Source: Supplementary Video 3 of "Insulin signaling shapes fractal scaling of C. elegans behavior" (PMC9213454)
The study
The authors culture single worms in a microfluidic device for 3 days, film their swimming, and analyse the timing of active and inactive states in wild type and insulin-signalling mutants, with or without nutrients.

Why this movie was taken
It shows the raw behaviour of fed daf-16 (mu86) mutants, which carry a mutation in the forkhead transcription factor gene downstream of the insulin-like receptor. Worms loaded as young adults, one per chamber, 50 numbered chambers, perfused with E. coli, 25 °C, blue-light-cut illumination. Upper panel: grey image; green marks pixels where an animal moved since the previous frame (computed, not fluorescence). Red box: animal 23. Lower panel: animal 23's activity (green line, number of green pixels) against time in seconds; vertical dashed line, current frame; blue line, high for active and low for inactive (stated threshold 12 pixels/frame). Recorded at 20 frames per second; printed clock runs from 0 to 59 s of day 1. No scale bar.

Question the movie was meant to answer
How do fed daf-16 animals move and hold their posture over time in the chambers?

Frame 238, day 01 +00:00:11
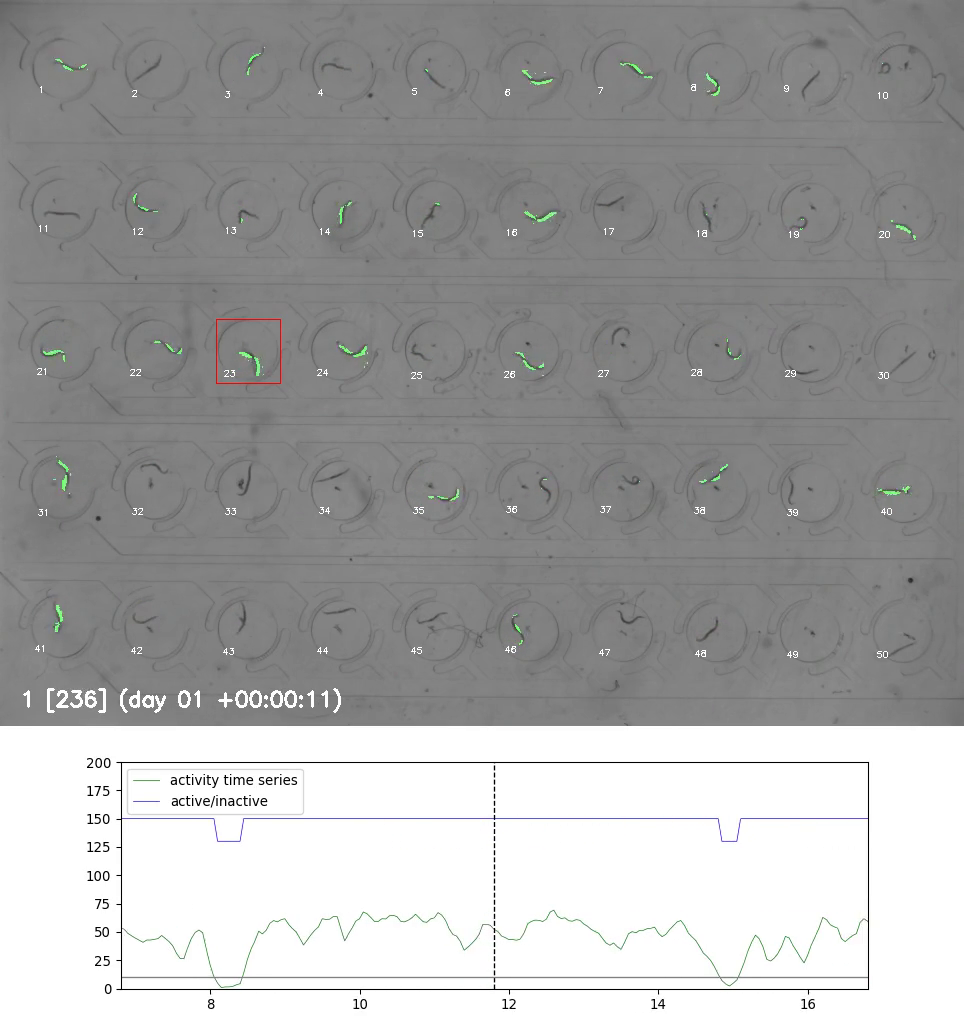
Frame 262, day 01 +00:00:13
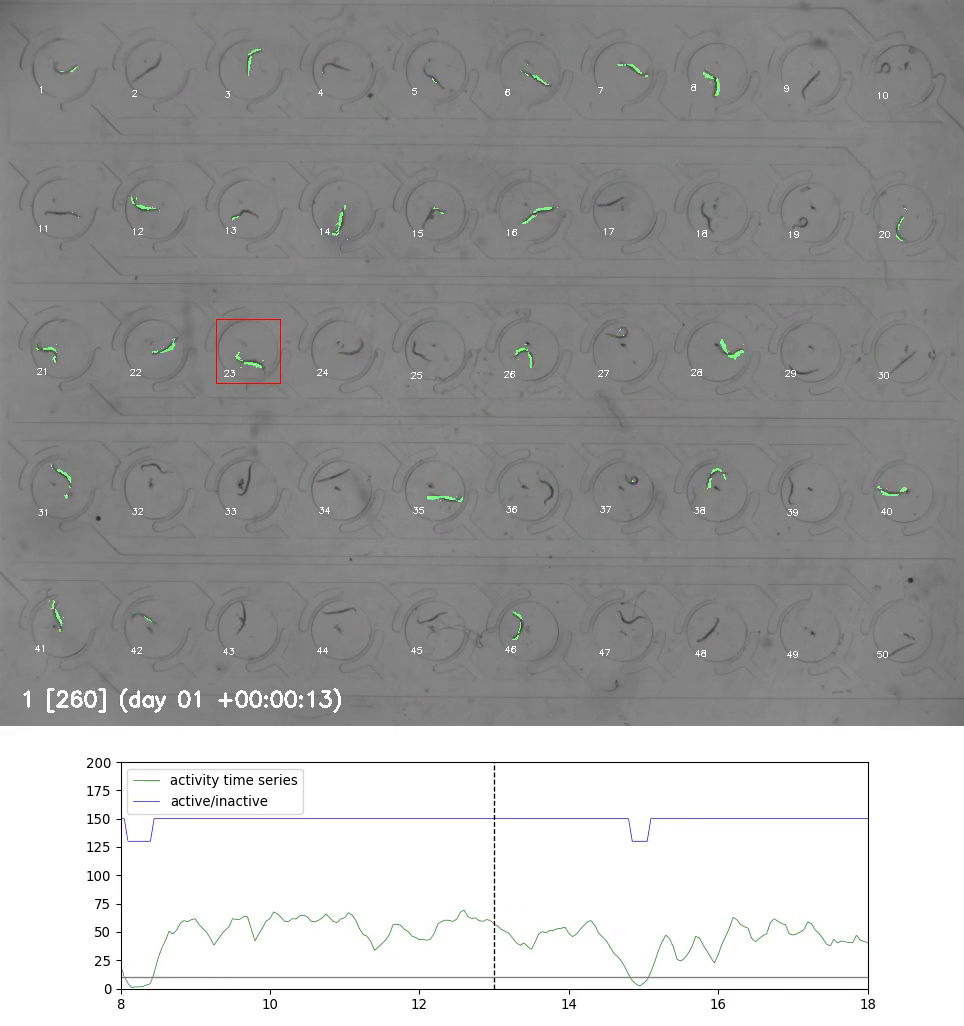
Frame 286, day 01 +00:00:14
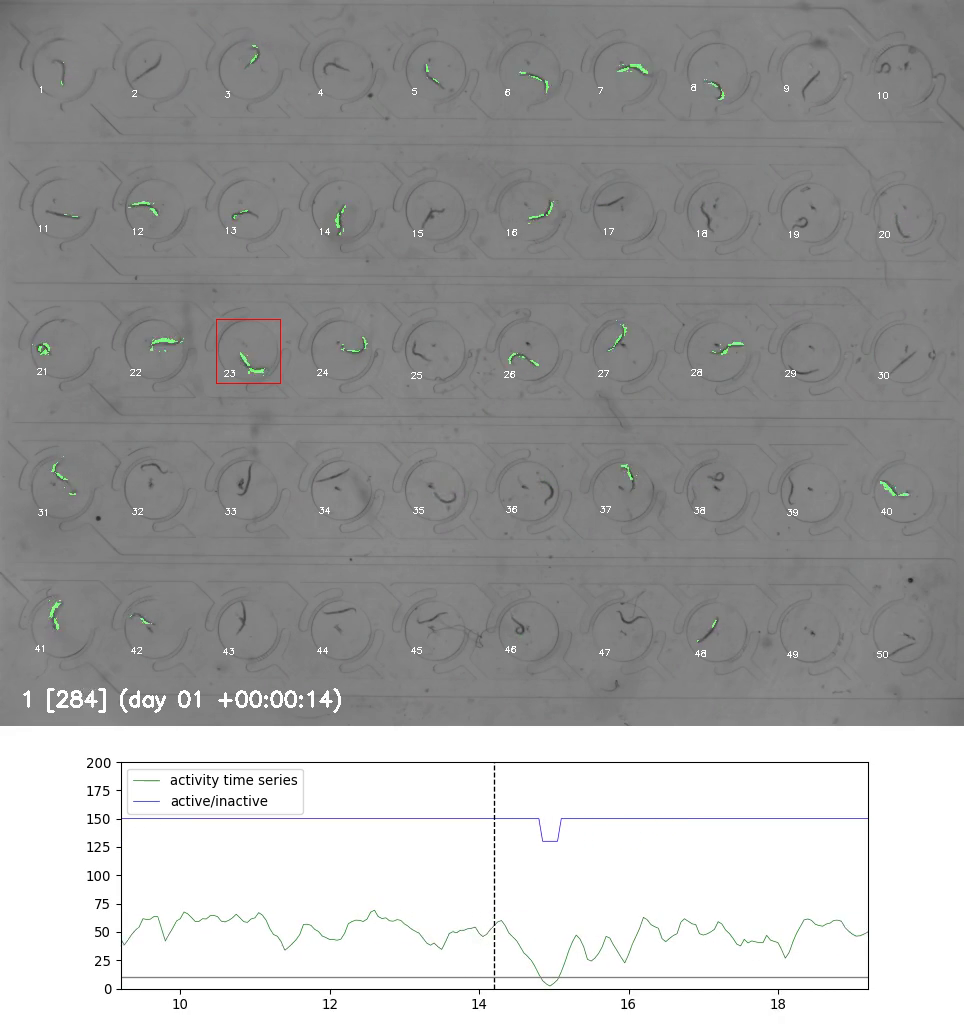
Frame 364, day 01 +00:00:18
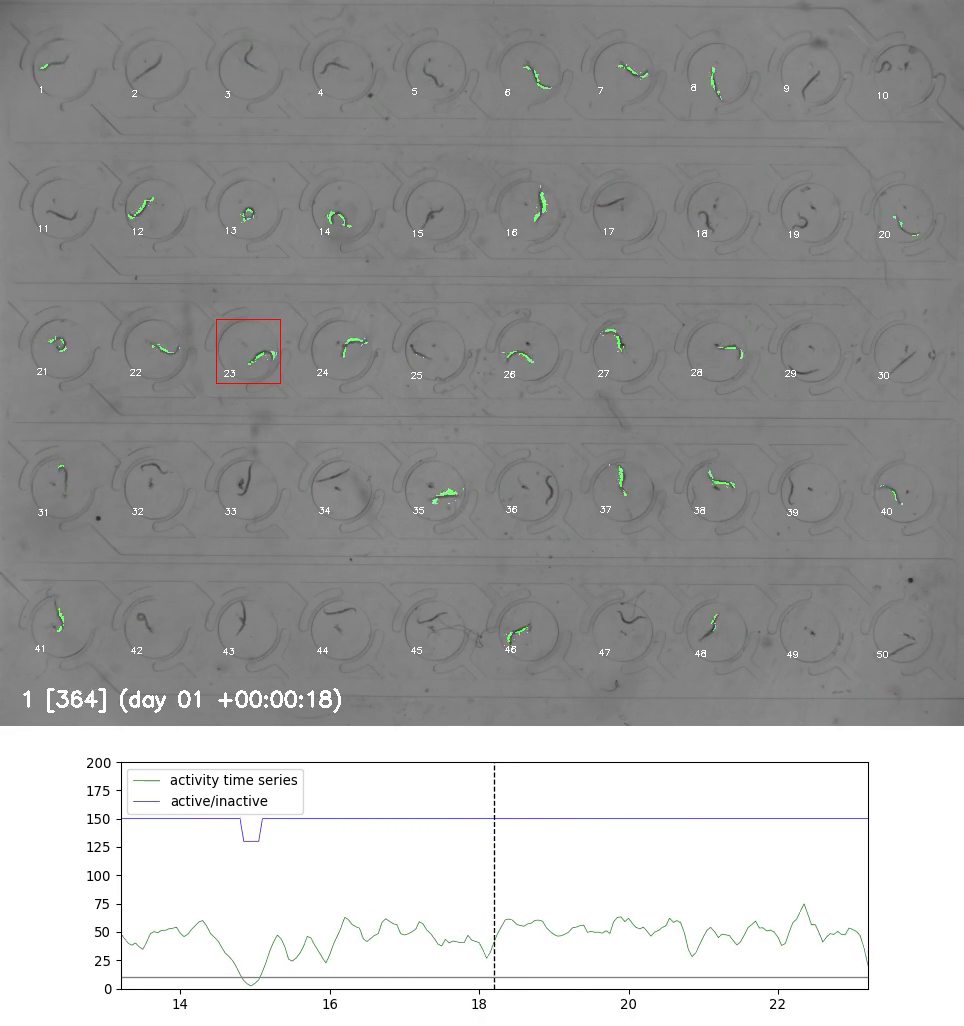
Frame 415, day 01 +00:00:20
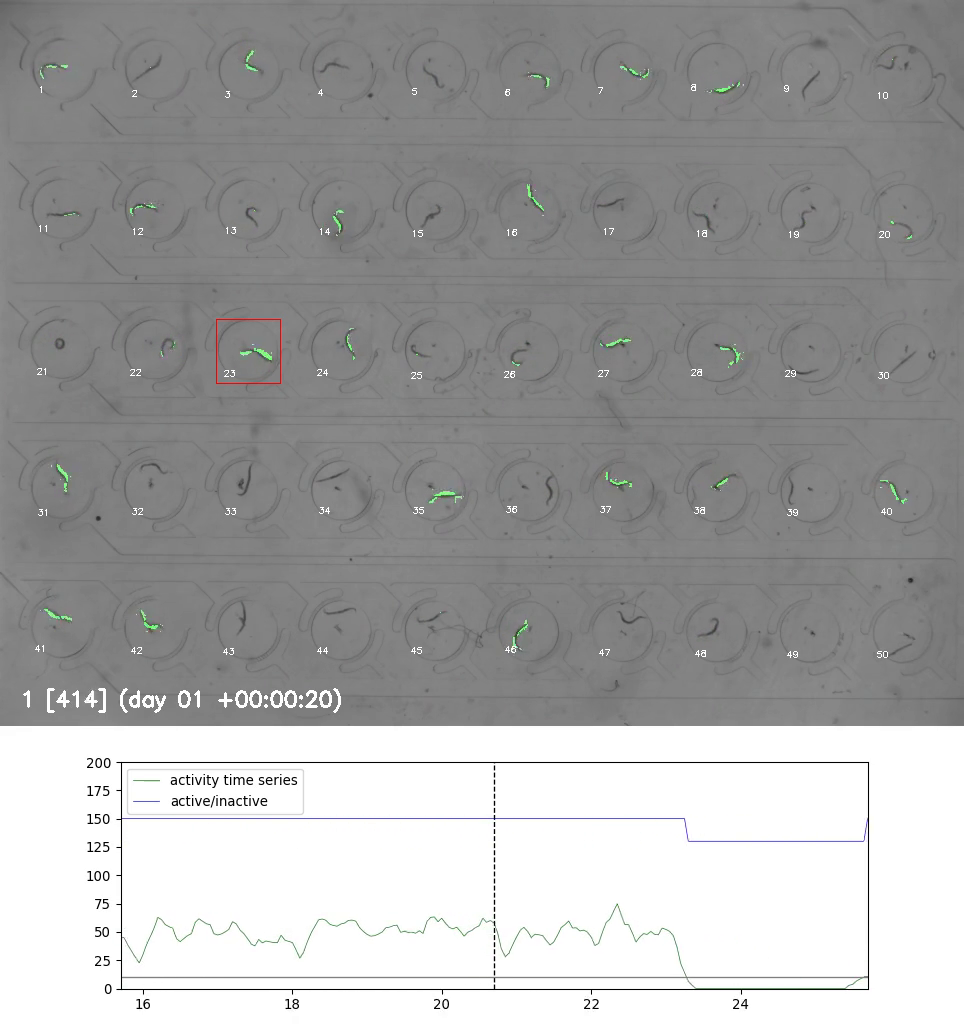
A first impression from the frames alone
Bodies keep winding tighter after swimming has stopped. In these animals motion marks vanish or nearly vanish first, then an open hook, arch or nearly straight body curls further over roughly 0.5-3 s. In the notes' count, 16 of 58 stops of at least 1 s tightened and 3 loosened, so the drift is biased toward bending. RIS activation elsewhere stops motor-neuron oscillation while keeping muscle tone, but holding tone alone would freeze posture and does not explain progressive tightening. Inference: one muscle side keeps being driven, or the opposing side relaxes first. Passive elastic recoil to a curved rest shape is an alternative.

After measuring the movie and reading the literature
Worms curl tighter just after they stop swimming
In this film of a daf-16 mutant, 25 of 35 swimming pauses lasting a second or more ended with the worm curled tighter than when the pause began (2 ended looser), which looks like slow entry into a bent resting pose that is already known.

What could not be tested comes first. These films show body shape only: no muscle or nerve activity, no paralysed worms, and at 31 pixels per worm the dorsal and ventral sides cannot be told apart. The cause is therefore open.

The event itself is real. A swimming worm bends to one side, then the other; when a daf-16 worm pauses, an open hook often goes on closing. Enlarged frames show it in animals 37, 40, 42 and 7, though animal 40's motion marks came back twice. Of 35 pauses of a second or more in 20 animals, 25 tightened, 2 loosened and 8 did not change. Swimming moments that started equally bent mostly opened instead. Tightening took about 0.9 s. Sixteen pauses ended shorter than half the body extent, seven of them already so at the start.

Part of the puzzle is the display. A worm counts as inactive below 12 changed pixels, and slow curling slips under that line. With marks absent or nearly so, the bias shrinks: 6 tightened and 1 loosened among 14 pauses, and 49 against 19 among 115 unmarked stretches of half a second or more.

In the other two films the repeat is only partial. Short pauses tightened 12 against 0 of 45 in wild type and 9 against 0 of 33 in daf-2, but most did not change, and unmarked stretches gave 6 against 3 and 4 against 4.

The source paper names the pause 'posing', a posture that is kept, and lists its times. Figures 1-4 and Extended Data Figures 1, 8 and 9 plot activity, durations, correlations or a model, never curvature. The nearest known result is that swimmers stop and curl into an 'O' or '6' (PMC4102393); quiescent swimmers are also more curved on average (PMC6834590). What is left as new is the time course.

I think this is active entry into posing. A sharper idea is that the last bend fails to switch sides and runs on, as a threshold model would allow (PMC8560089). I tested the side: of 16 pauses whose midline could be followed, 13 ended bent the same way as they began, 9 with a larger bend and 3 reversed; 9 others could not be followed. That is support for same-side bending, but modest. Elastic recoil is unlikely because worms with muscle inhibited on both sides straighten; slow turns remain possible. The next test is muscle calcium on both sides during a pose.

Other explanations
1. Display threshold: worms look stopped but still move slowly. Partly true. Tightening falls from 25 v 2 (of 35) at <=12 px to 6 v 1 (of 14) in extent at <=3 px. It explains the paradox, not the direction; 49 v 19 remain in 115 zero-mark runs. As the whole story 15%.
2. Slow reorientation turn (omega-like curl) instead of a pause: not tested; possible for full coils. 15%.
3. Passive recoil to a curved rest shape: a published statement says inhibiting muscle on both sides straightens worms (PMC8560089); no paralysed control in these movies, so the direct test is missing. 4%.
4. Segmentation or focus loss: raw pictures show real curls. 1%.
Side questions: pure freezing, as bending angles under RIS activation (PMC6736843), does not fit the 25 tightening stops; it could fit the 8 unchanged ones. A stop begun by RIS with residual drive is untested. A fixed bending side per animal is not supported: 30 of 38, p=0.14.

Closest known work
Nearest: PMC4102393 (opened by word search): CeleST says swimming C. elegans 'can sometimes stop and curl up' into an 'O' or '6', scored as percent time curled. Same act and shape. PMC6834590 (opened by word search): swimmers in microfluidic chambers are more curved in quiescence (4.5 v 3.9 rad), a state average over sleep-like bouts. Left as new: the time course, a one-way tightening over about 1 s after the stop.
PMC7478975 (opened): same group; posing as motionless in a bent posture, kinked rest posture 'data not shown'; no winding.
PMC6736843 (opened): RIS stop freezes bending angles; here most grow.
PMC8560089 (opened): thresholds end each bend; no pauses in the passages read.
PMC2834598 (opened): quiescence in liquid with high cholinergic drive and uniformly contracted muscles; no match for posture.
PMC4646455 (opened): frpr-4 overexpression gives quiescence and deep bends, the bends measured while moving.
PMC4099128: abstract only, hockey-stick posture in lethargus.
The 2008 episodic-swimming paper was not found in the searches.

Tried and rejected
Regression or swim phase: matched swimming instants mostly loosen (58% v 20%). Claim that the strict effect holds in all three genotypes: withdrawn, wild type 6 v 3 of 24 and daf-2 4 v 4 of 11. Claim that final curls exceed nearly all swimming bends: narrowed to 16 of 35 below 0.5 (7 already so at onset) and 23 of 35 below the animal's own 5th percentile. Fixed bending side per animal: 30/38, p=0.14. Head-first curling: 37 of 57 had more bend in the half called head, but the head call is weak in several animals, so not claimed. Three of 16 followed stops reversed bend sign (animal 12, and animal 21 twice), against the missed-switch reading. A check ran out of memory and was redone as a check.

